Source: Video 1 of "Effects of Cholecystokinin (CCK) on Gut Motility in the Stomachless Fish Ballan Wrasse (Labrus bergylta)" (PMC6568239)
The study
The authors keep whole intestines from juvenile ballan wrasse (15-20 g), a fish without a stomach, in aerated Ringer's solution at 14 °C, film them by time lapse, and test what the gut hormone cholecystokinin (CCK) and blockers of its receptors do to motility.

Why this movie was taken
It is a side experiment on the gallbladder. Gallbladders containing bile were removed from anaesthetised fish, placed in Ringer's solution, left for 20 min, then exposed to 2 nM CCK-8S, a sulfated eight-amino-acid CCK fragment. Four were filmed, for 1 h. The first part of the video is before CCK-8S and the second part is from its addition onward. It is a single colour view against a bright background, with no fluorescent marker; colours are those of the tissue and its contents. Playback is 30 times real speed. The two end frames seen carry no clock, scale bar or labels, and the time of addition is not stated.

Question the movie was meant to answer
How does the isolated gallbladder behave without and with CCK-8S in the bath?

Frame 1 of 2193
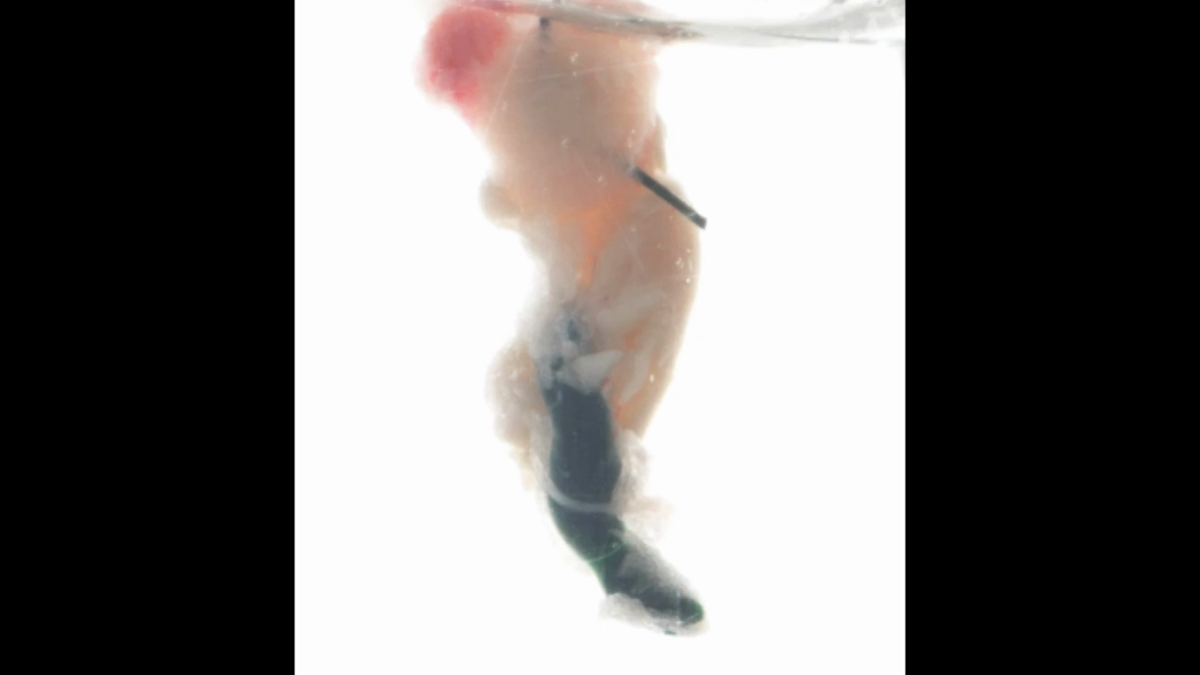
The gallbladder hangs here as an elongated, thin-walled sac, and its concentrated bile serves as a natural marker of its volume because the pigment absorbs the backlight. An epithelium lines the sac and, in vertebrates generally, concentrates hepatic bile between meals, while smooth muscle in the wall sets its tone. After a meal, fat and protein prompt gut endocrine cells to release CCK. In mammals CCK contracts the gallbladder through CCK1-type receptors on the muscle and on nerves, while the sphincter at the duct's outlet relaxes, so that bile reaches the intestine. A stomachless fish has no gastric reservoir to meter food, so timing bile delivery to the meal may matter especially. With the organ isolated, the bath can test whether CCK-8S acts locally, without brain or circulation.

At this first frame, before the peptide, the gallbladder is well filled: bile darkens it from neck to blunt tip, and no bile cloud is visible in the Ringer's. Small dark patches at the neck are probably bile in the duct. The bends and slight narrowings could reflect resting muscle tone, or tethering by the pale strand and fatty tissue around it. The attached pale mass is probably liver or gut, and the red lobe possibly spleen. One frame cannot show whether the wall is contracting spontaneously.

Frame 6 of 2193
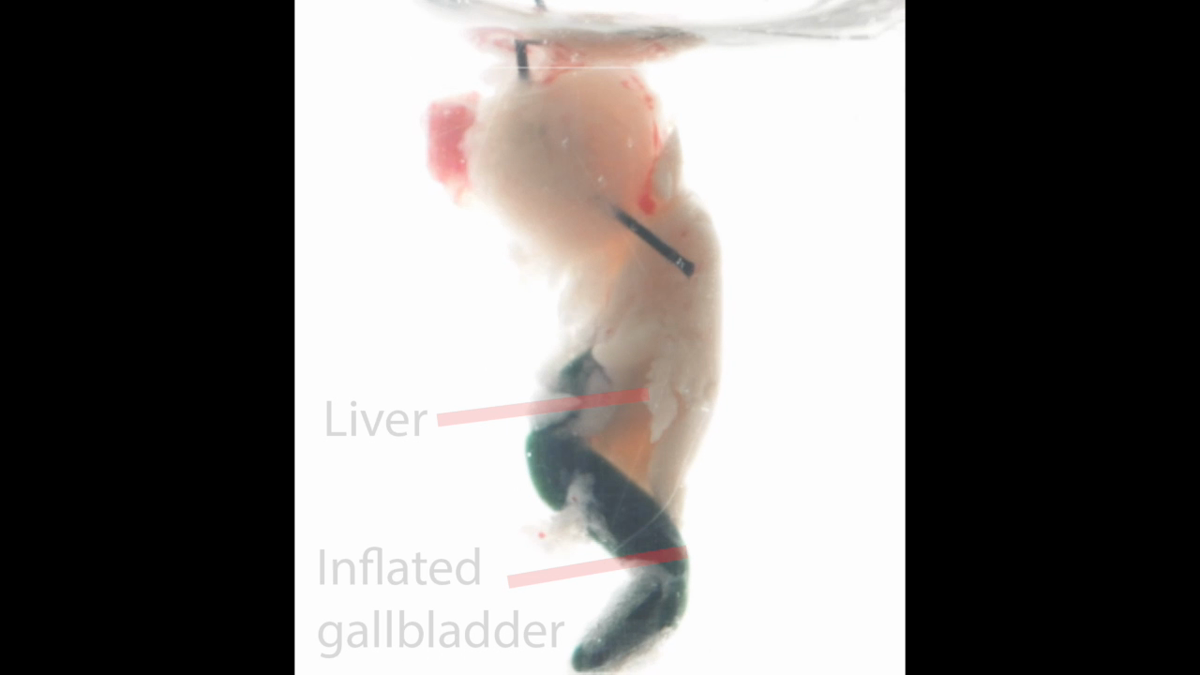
The gallbladder is in its storage state: the authors label it "inflated", so its wall is holding a large bile volume, probably with the muscle at low tone. Bile fills the sac to its blunt tip, paler only at the rim where the light path is short, and none clouds the Ringer's. The dark strand above the neck is probably bile in the duct.

The sac's new folded course is not a contraction. The pale mass, red lobe and connective tissue all change form and arrangement together within five frames, probably seconds of real time, which suggests a cut or a repositioned preparation. Widths in the two views should therefore not be compared, and the first frame may not belong to this baseline.

The liver label ends beside the sac, where the lobe meets a pale flap, so the tissue the sac hangs against is probably liver; the large pale mass near the suspension could still be liver or gut. With that tissue attached, gut nerves could also contribute to a CCK response, so my "isolated organ" was too strict.

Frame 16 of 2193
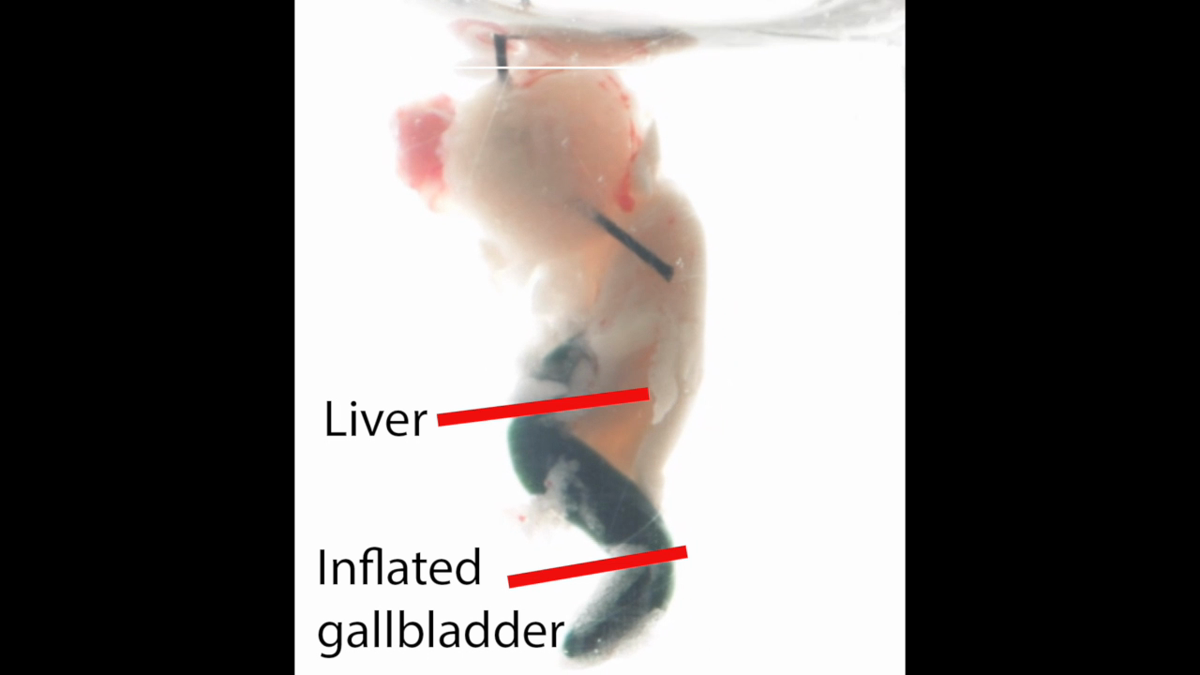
The gallbladder stays in its storage state: over what is probably about ten seconds, its wall does not visibly squeeze. The sac keeps its fold, its width along the upper limb and its dense bile down to the blunt tip, and no bile enters the Ringer's, which fits muscle at low or steady tone. This is too short to exclude slow spontaneous contractions.

The preparation as a whole drifts sideways and then comes nearly to rest, while the gallbladder and the liver beside it rise slightly toward the suspension. The shortened tissue between them could reflect a weak contraction of any attached gut, but swinging or settling after handling is at least as likely. Either way, the sac is being carried by its attachments.

As it shifts, the dark patch above the neck looks broad and rounded, so it may be a bile-filled part of the neck partly hidden by pale tissue, rather than the duct strand I proposed.

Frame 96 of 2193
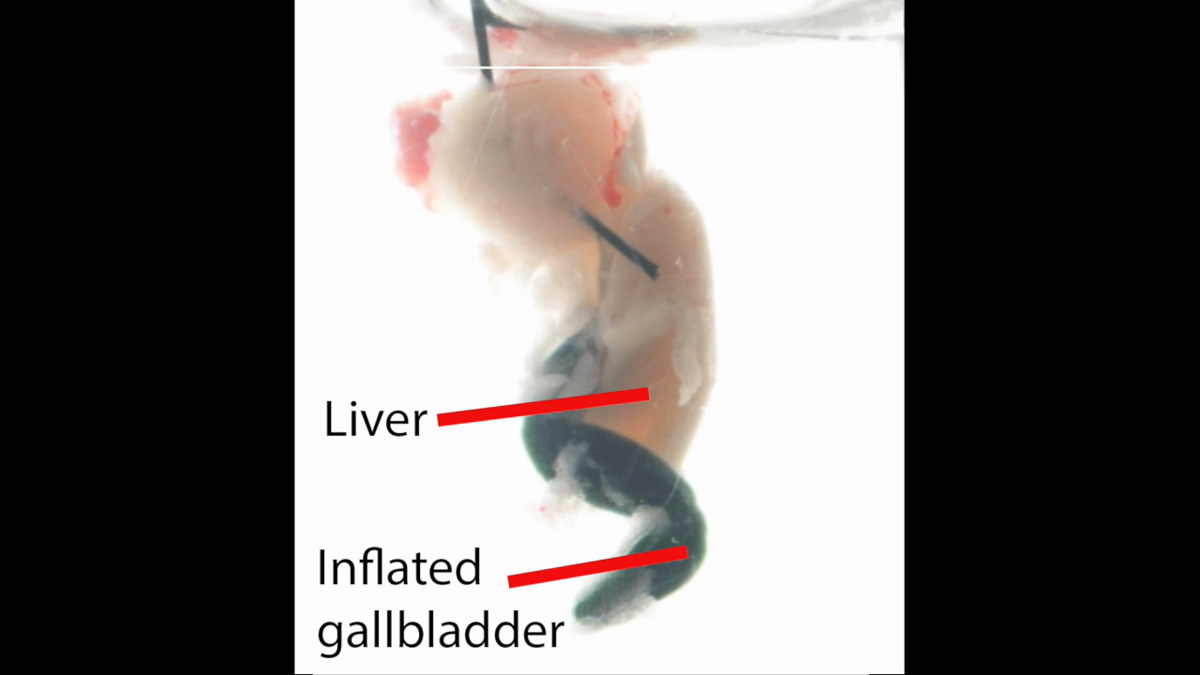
The gallbladder is folded more tightly around a nearly constant bile volume, and handling probably starts this. Over probably a minute and a half, the tissue near the suspension and its support first shift abruptly together, about a quarter of the way in. In the next fifteen seconds or so the blunt tip rises and the far shoulder swings outward; the sac then holds this shape for the rest of the interval. Neither limb clearly narrows or shortens, the bile stays dense to the tip, and none clouds the Ringer's, so this is not the squeeze expected of an expulsive contraction.

A pull or twist passed down from the suspension explains the timing, because the support moves just before the fold tightens. Uneven muscle tone along the sac could have added to the bend. A slight notch on the outer side of the fold, softer by the end, may be a local band of wall tension, though kinking or a tethering strand could also produce it. No rhythmic contraction stands out in this stretch, perhaps because the disturbance masks it.

The dark patch above the neck now tapers obliquely, which keeps a bile-filled neck or duct plausible.

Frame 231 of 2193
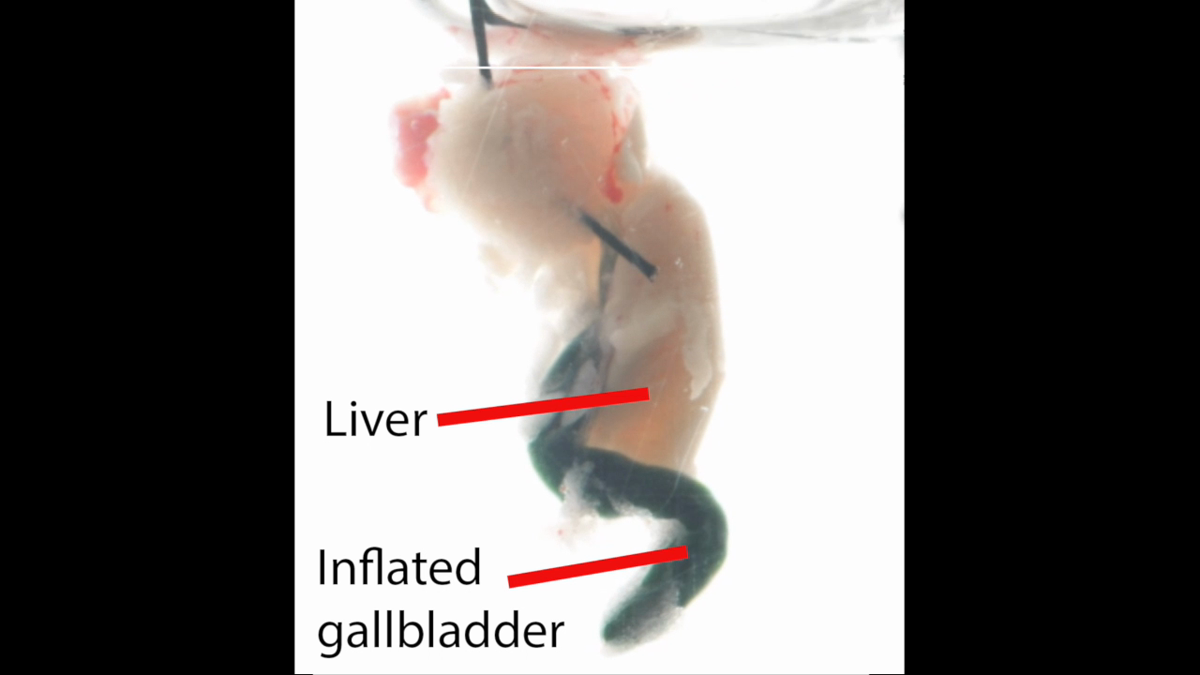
The gallbladder wall now contracts locally and lets go again, and this happens twice in about two minutes. A dent forms along the side of the neckward limb that faces the liver about 40 to 50 seconds in, so the limb loses its smooth convex outline and narrows. It smooths out over the next half minute, then a second dent forms there about 50 seconds after the first and eases before the end. Recurrence at the same place favours a rhythm in the smooth muscle over a single pull. A contracted band would displace bile toward the tip or the neck.

The change is not purely muscular. The first dent comes with an abrupt shift of the whole sac, after which the fold opens into a rounder curve and the tip swings outward, so traction or torsion from the attached tissue also contributes.

The dark course above the neck becomes longer and clearer, consistent with bile entering the duct or with pale flaps moving aside. No bile clouds the Ringer's, so the sac is not visibly emptying. Without a marked addition time, this cannot be assigned to CCK-8S rather than spontaneous activity.

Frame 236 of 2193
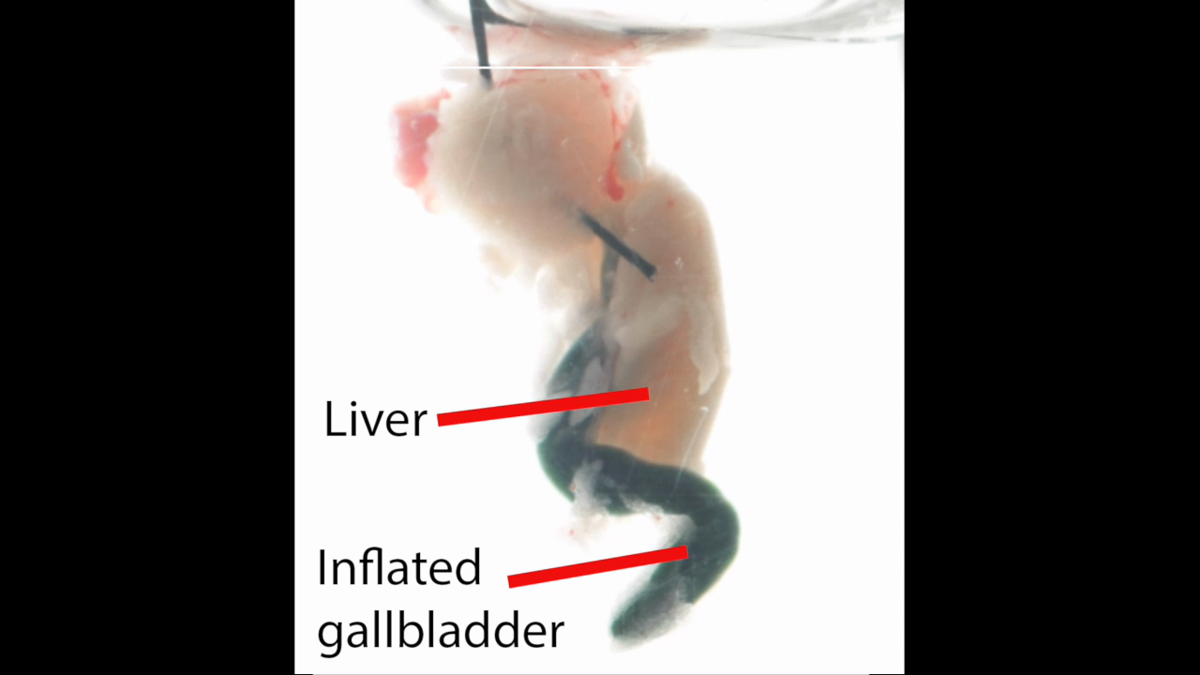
The gallbladder remains in storage and does not visibly squeeze; over probably a few seconds, it is carried sideways with the liver. The pale tissue near the suspension point barely moves, while the liver and sac shift together toward the sac's outer bend. That pattern fits a hanging preparation swinging from its attachment, perhaps nudged by bath flow. A brief contraction in the attached gut could also tug on it, but no constriction shows there. The sac keeps its double curve, its limb widths and the dent facing the liver, so the proposed wall tone neither clearly deepens nor relaxes. Bile stays dense, and none clouds the Ringer's.

This swing strengthens passive traction as an explanation for the tip's earlier outward movement. The straight, blunt-ended dark bar above the liver is probably suture thread or a support; only the softer dark course running behind it to the neck remains a candidate bile duct, so my earlier "dark strand" reading needs that limit.

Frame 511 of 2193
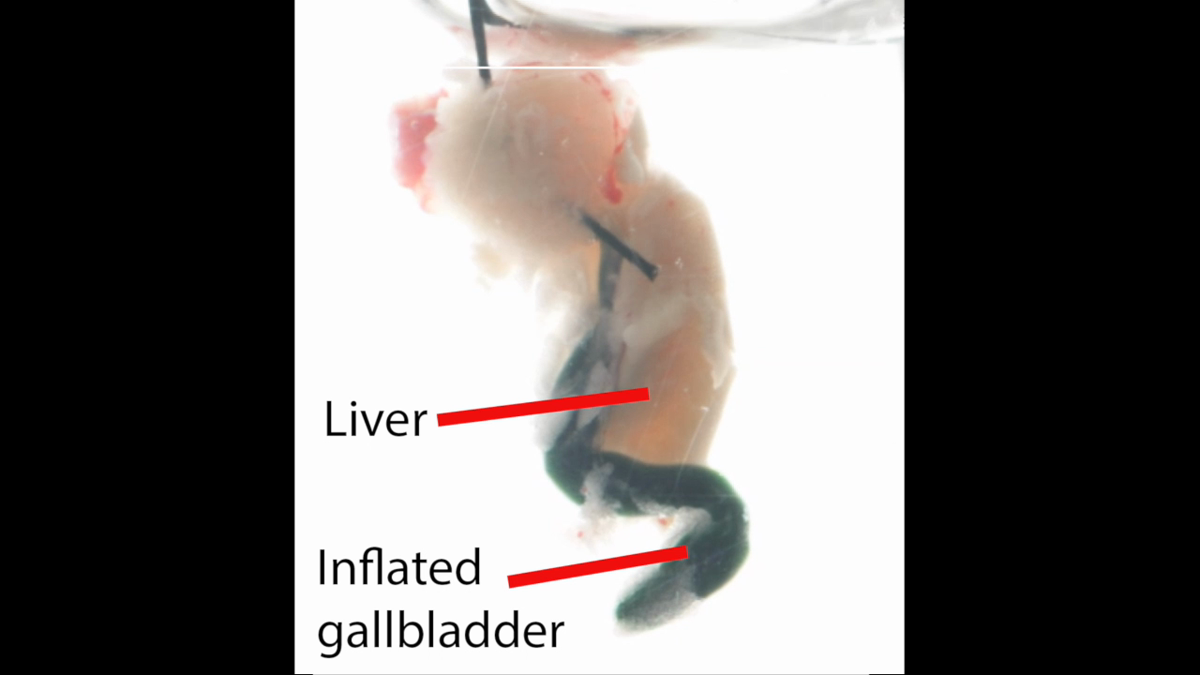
The gallbladder contracts rhythmically while keeping its bile: over probably four to five minutes, six contraction waves run along its middle limb. In each, a band along the liver-facing wall draws in, narrowing the limb by roughly 15 to 20 per cent, and then relaxes as the wall behind it bulges. The waves recur about every 44 seconds and take about 20 seconds to cross the limb from the far shoulder to the bend near the neck, that is, from the blind end toward the outlet. Wall narrowing that travels and repeats is hard to explain by swinging, and the tissue near the suspension stays still. The liver's free edge sways at the same period but less, so the contracting sac may be tugging it.

In mammals, gallbladder muscle is spontaneously rhythmic, interstitial cells may help pace it, and the electrical waves probably start at the fundus and run toward the cystic duct [PMC6010895]. Something similar may act here, though pacemaker and nerve roles are not visible.

The bile-filled area stays constant within a few per cent and no bile clouds the Ringer's, so these waves probably shift and mix bile against a closed or resistive outlet rather than expel it. The level middle limb and raised shoulder at the end are one phase of a wave. With no CCK-8S addition marked, the rhythm looks spontaneous.

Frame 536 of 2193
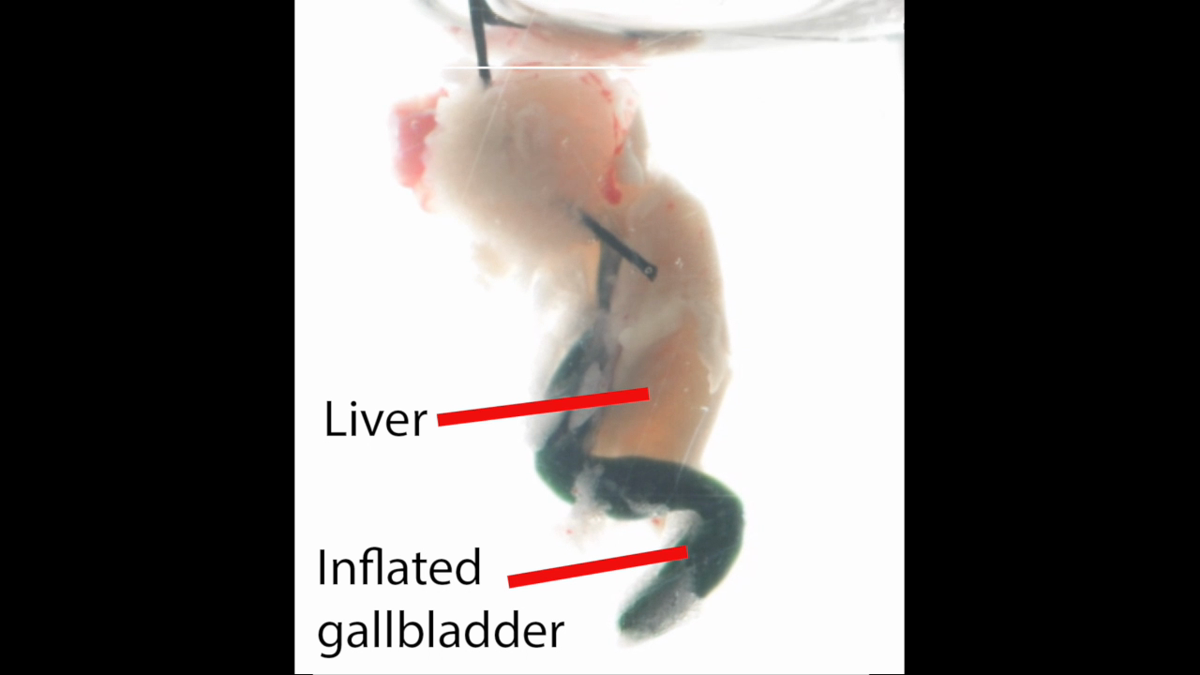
The gallbladder passes one more of its contraction waves. Over probably less than half a minute, the dip in the middle limb's liver-facing wall deepens for the first several seconds and then fills out as the raised far shoulder sinks, leaving one smooth convex slope. Contraction at the shoulder end followed by relaxation nearer the neck fits the earlier waves, which ran in that direction, and would push a pocket of bile toward the neck. The middle limb looks wider where the dip was, as expected of a wall that has relaxed. In-plane rotation of the sac could add to the effect.

The liver and neck-side bend also drift together, and faint bubble-like rings cross the bath near the surface around this time, so bath disturbance may have contributed. The shoulder's drop exceeds the liver's drift, however, and it falls about when the rhythm predicts, so simple swinging is insufficient. Bile stays dense, none clouds the Ringer's, and the duct course is little changed, so this is a wave within a closed sac, not emptying. The rings do not establish CCK-8S addition.

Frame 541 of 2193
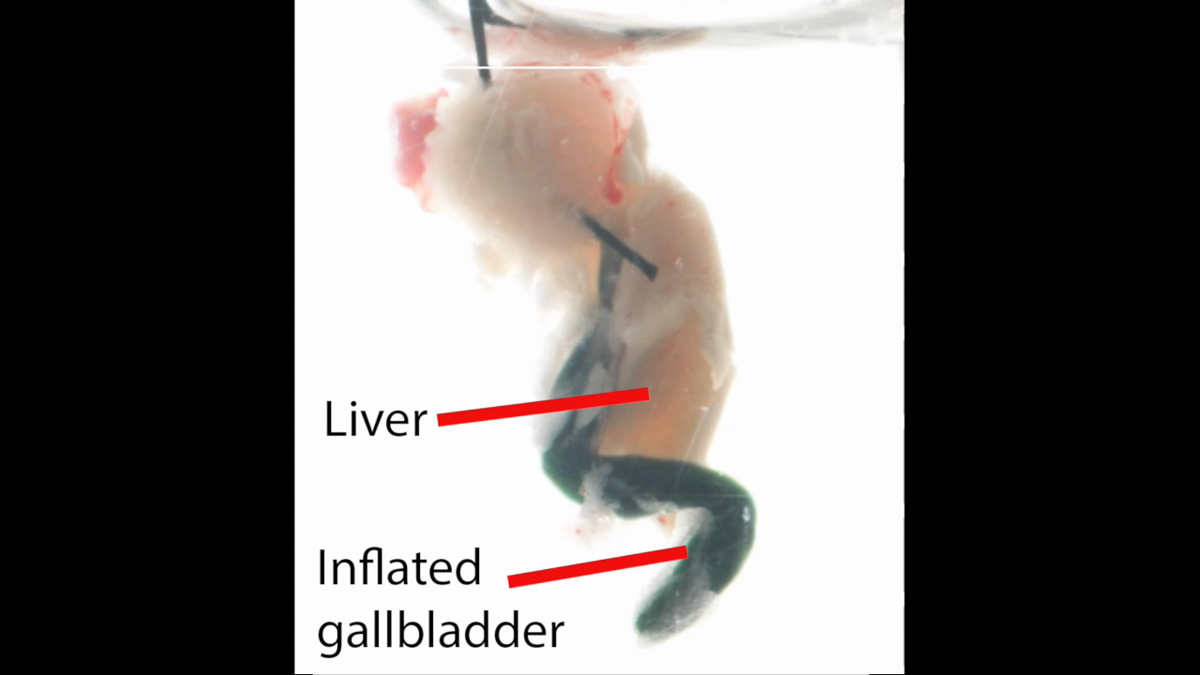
The gallbladder is being carried passively and is not squeezing: over probably a few seconds, the lower preparation swings toward the sac's far shoulder while the tissue near the suspension stays nearly still. Displacement grows with distance from the suspension, small at the liver's free edge, larger at the neck-side bend and shoulder, and greatest at the blunt tip. That gradient fits a hanging organ rotating about its upper attachments, with the dark bar's changed end view hinting at a slight twist, probably from bath flow. A brief tug from attached gut cannot be excluded.

The terminal limb hangs a little more steeply and its hook opens slightly, so a small relaxation along its inner curve is possible, but swing and twist are sufficient explanations. The middle limb keeps its width and smooth slope; five seconds is only about a tenth of a wave cycle, too short to show the next contraction. Bile remains dense, none clouds the Ringer's, and the duct course is little changed, giving no sign of a CCK-8S response.

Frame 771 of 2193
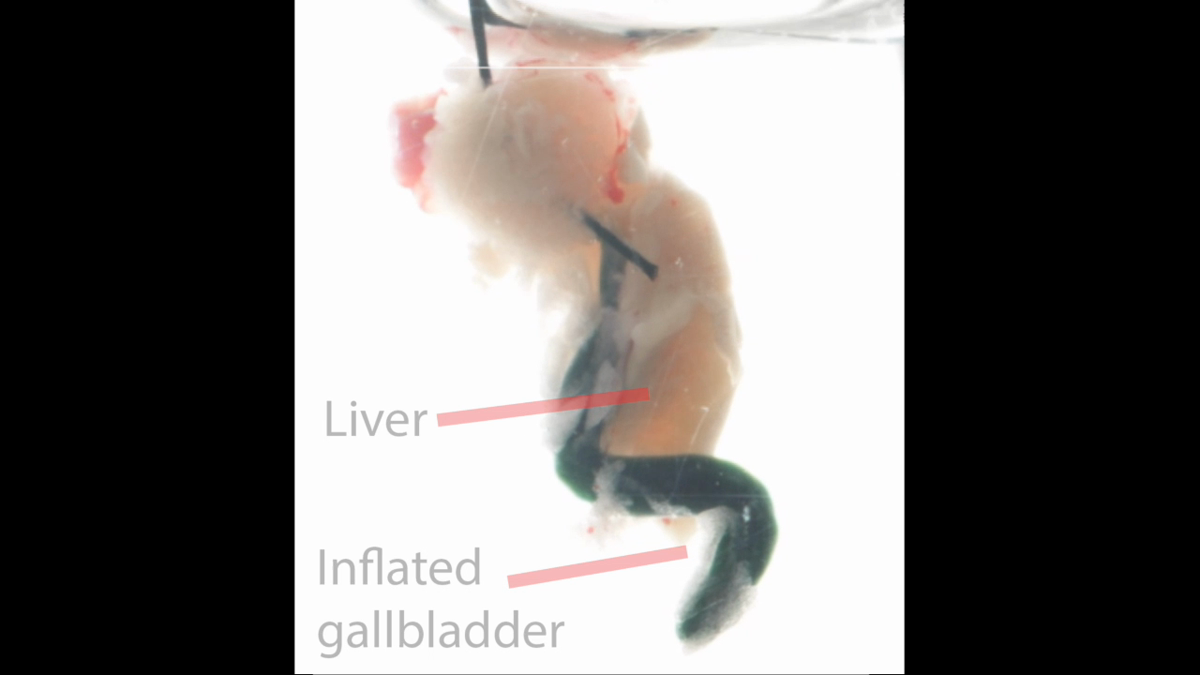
The gallbladder keeps contracting rhythmically, and after a weak, irregular stretch the waves become stronger and somewhat slower. Over probably about four minutes, the wave pattern is faint for the first minute or so, just after the bath disturbance, then returns as clear waves about every 52 seconds. In each, the far shoulder arches up against the liver, the bulge moves toward the neck-side bend over roughly 20 seconds with a narrowing behind it, and the blunt tip tucks in and swings out again. The wall moves about half as far again as it did before the disturbance. This is a wave of smooth-muscle contraction running from blind end toward outlet, probably spontaneous, with the swinging tip partly its mechanical consequence.

The tissue near the suspension does not share the movement, and the liver's free edge sways in step but less. Twisting and bath flow probably add to the tip's excursions and to its net outward drift.

Each narrowing is local and reverses, the bile-filled area as a whole hardly changes, and no bile clouds the Ringer's, so the waves move bile within the sac without emptying it. A stronger, slower rhythm might follow stretch of the wall or recovery from the disturbance; the movie cannot say which. The labels' fading does not mark CCK-8S addition, so this activity cannot be attributed to it.

